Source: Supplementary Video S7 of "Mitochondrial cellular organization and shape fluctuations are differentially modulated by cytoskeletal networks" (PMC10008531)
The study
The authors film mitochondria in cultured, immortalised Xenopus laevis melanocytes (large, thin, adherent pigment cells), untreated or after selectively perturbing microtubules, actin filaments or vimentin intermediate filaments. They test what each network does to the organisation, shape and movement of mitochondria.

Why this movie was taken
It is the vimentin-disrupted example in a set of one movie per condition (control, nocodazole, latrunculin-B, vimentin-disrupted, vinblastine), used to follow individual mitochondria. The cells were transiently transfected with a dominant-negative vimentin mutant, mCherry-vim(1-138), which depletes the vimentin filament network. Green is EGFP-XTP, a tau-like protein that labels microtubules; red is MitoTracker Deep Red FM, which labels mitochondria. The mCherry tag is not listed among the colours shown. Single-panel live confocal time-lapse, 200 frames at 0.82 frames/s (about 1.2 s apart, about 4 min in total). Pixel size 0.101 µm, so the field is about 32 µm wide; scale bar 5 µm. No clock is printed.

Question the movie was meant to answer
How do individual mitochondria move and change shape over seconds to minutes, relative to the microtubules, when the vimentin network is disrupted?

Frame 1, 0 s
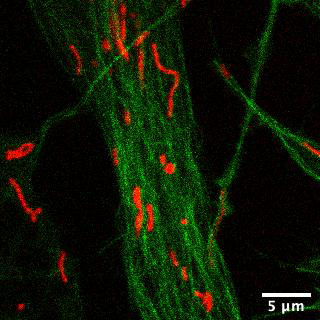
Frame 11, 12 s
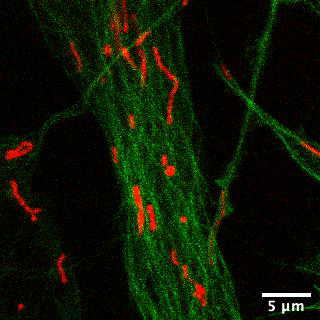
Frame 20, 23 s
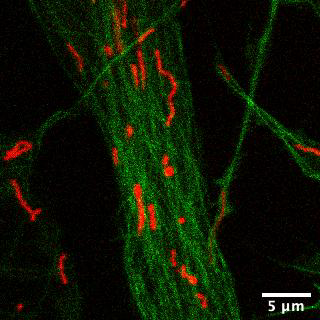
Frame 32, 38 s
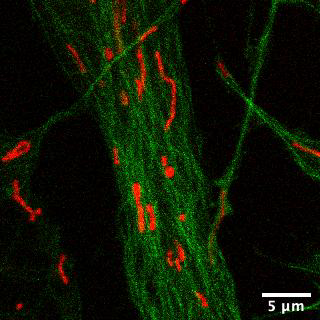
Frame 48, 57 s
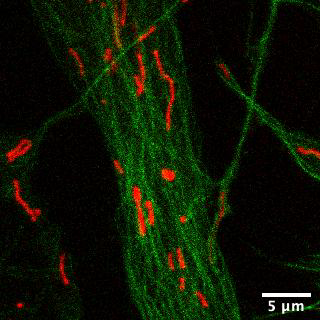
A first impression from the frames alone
The mitochondrion bends at a fixed place in the cell, packs into a knob there, and re-bends at nearly the same site after release. Seen: the elbow stays in nearly the same place while the inner arm shortens into it (about 145-200 s). A compact knob forms by about 200 s and opens into a smooth rod between 228 and 236 s. The bend is sharpening again at about the same place by 243 s. A soft spot in the organelle should travel with the body, but here the body passes through the bend. The spur points toward the margin, where XTP-labelled bundles bow. Inference: a local constraint such as a bundle crossing, an ER or actin tether, or a junction between two tracks resists a push or inner-end motor pull. That this reflects vimentin loss is only a guess.

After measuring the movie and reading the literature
A mitochondrion folds into a loop, then opens
In one mitochondrion of one cell, one end advanced on a mid-length bend until that half folded into a small loop, and the loop then opened within seconds; a microtubule junction may help to set the bend, but this is not proven and the bend is not truly fixed in the cell.

A single mitochondrion, about 8 µm long, lies near the edge of a melanocyte process with a bend about half-way along. For the first 20 frames the bend travels with the organelle; it then rests for about 85 frames. From about frame 104 the inner end advances 3.4 µm toward the bend while the outer half stays roughly in place. The inner half neither swells nor slides round the corner: it doubles back into a spur, then a small loop on a stalk. Apparent length falls from 8.5 to about 5 µm at nearly constant area and recovers to 7.4 µm on opening. Opening takes seconds, with tip steps up to 1 µm/s. Drift is negligible. This much is seen, in one organelle.

Two parts of the first reader's account fail or stay open. The body is not seen to pass through the bend, since the length from outer tip to bend changes little. The bend after release begins 1.3-1.4 µm away and returns to the old site only in the last one or two frames. A cell-fixed bend cannot be told from a body-fixed one.

What holds the bend? Averaged green shows a curved microtubule bundle running on from the inner arm past the elbow, and its position shifts about 1 µm between early and late frames, as the bend does. But a ridge beside the organelle matches the bend in only 5 of 10 time windows, none in the first 30 frames when the bend is sharpest, and the bundle is lost between about frames 101 and 150. A junction of two microtubule paths is therefore my leading guess at 45%, with an organelle hinge, an unseen tether and plain mid-length buckling as live rivals. Motors and polarity are untested. After release the inner arm lies 1.0-1.4 µm to the side, as expected if that end left its path.

Vimentin loss need not be involved: rings open in 2 of 5 other movies, both untreated controls. The full cycle was found in 0 of 5, some sparsely sampled.

The paper reports ringed shapes, curvature statistics, and co-motion with microtubules; its tracked example from this movie is another mitochondrion. The nearest work opened shows rods in these cells shortening when one tip outruns the other, and microtubules bending against transient pins and relaxing on release. What remains new is one clear shorten-fold-open sequence, without a proven cause.

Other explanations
1. Intrinsic hinge in the organelle (about 20%). For: outer tip-to-bend distance about 4-4.7 µm for most of the movie, and the elbow travels with the body early. Against: after release the kink migrates 14 px in 10 frames.
2. Pinning by ER, actin or another unseen tether (about 20%). Compatible with the kinematics and with the frames lacking a matching ridge; no direct evidence.
3. Buckling with no special site, since a compressed rod bends near mid-length (about 15%). For: bend at 0.4-0.5 of the length throughout and often no matching ridge. Against: the spur lies along a visible bundle in averaged green.
(Rivals 1-3 compete with the junction, about 45%, as what sets the bend.)
4. As the driver: moving microtubules rather than motors (about 20%). For: ridge shift about 1 µm; the paper shows lateral co-motion of mitochondria and microtubules. Against: inner tip moved 3.4 µm.
5. Swelling (about 3%): dim centre, near-constant area and rod width recovered speak against it.
6. Focus, drift or a second mitochondrion (about 3%): checks speak against it.
7. Vimentin loss as cause: untestable with one cell; rings open in controls too, and the VIM- shape rate equals control, 0.08/s.

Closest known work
NEAREST OPENED: PMC6013701 (keyword passages), same cell line: rods shorten in retrograde runs because the rear tip outruns the leading tip; loops are listed as a morphology. Same: unequal tip motion shortens a mitochondrion. Differs: no folding or release.
PMC4790857 (keyword passages): microtubules bend when segments move toward transient pinning points and relax on release. Same kinematics, different object.
PMC10008531 (source, opened): filaments mechanically deform mitochondria, ringed shapes exist; statistical, no such cycle.
Not opened: PMC12377718 (lasso and donut mitochondria under hypoxia), PMC10998583 (tensile force drives fission).
LEFT AS NEW: one time-resolved shorten-fold-open cycle in one mitochondrion. The link to a microtubule junction is a hypothesis. Searches covered openly licensed titles and abstracts only.

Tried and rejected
Drift, duplicate frames and signal loss excluded. Shortest-path centrelines cut across the loop (about frames 142-187), so those curvatures were discarded. A rightmost-point apex misleads while the rod is gently bowed (frames 21-135); a two-segment fit was used before and after instead. Ring by hole counting failed. Continuous bundle tracking failed in frames about 101-150. The outboard-ridge chance test gave 5 of 10 windows and lowered my probability. Not run because the data cannot support them: motor direction or polarity, ER or actin at the elbow, frequency of folds per condition (one VIM- movie), and a longer look after release (movie ends 8 frames later).

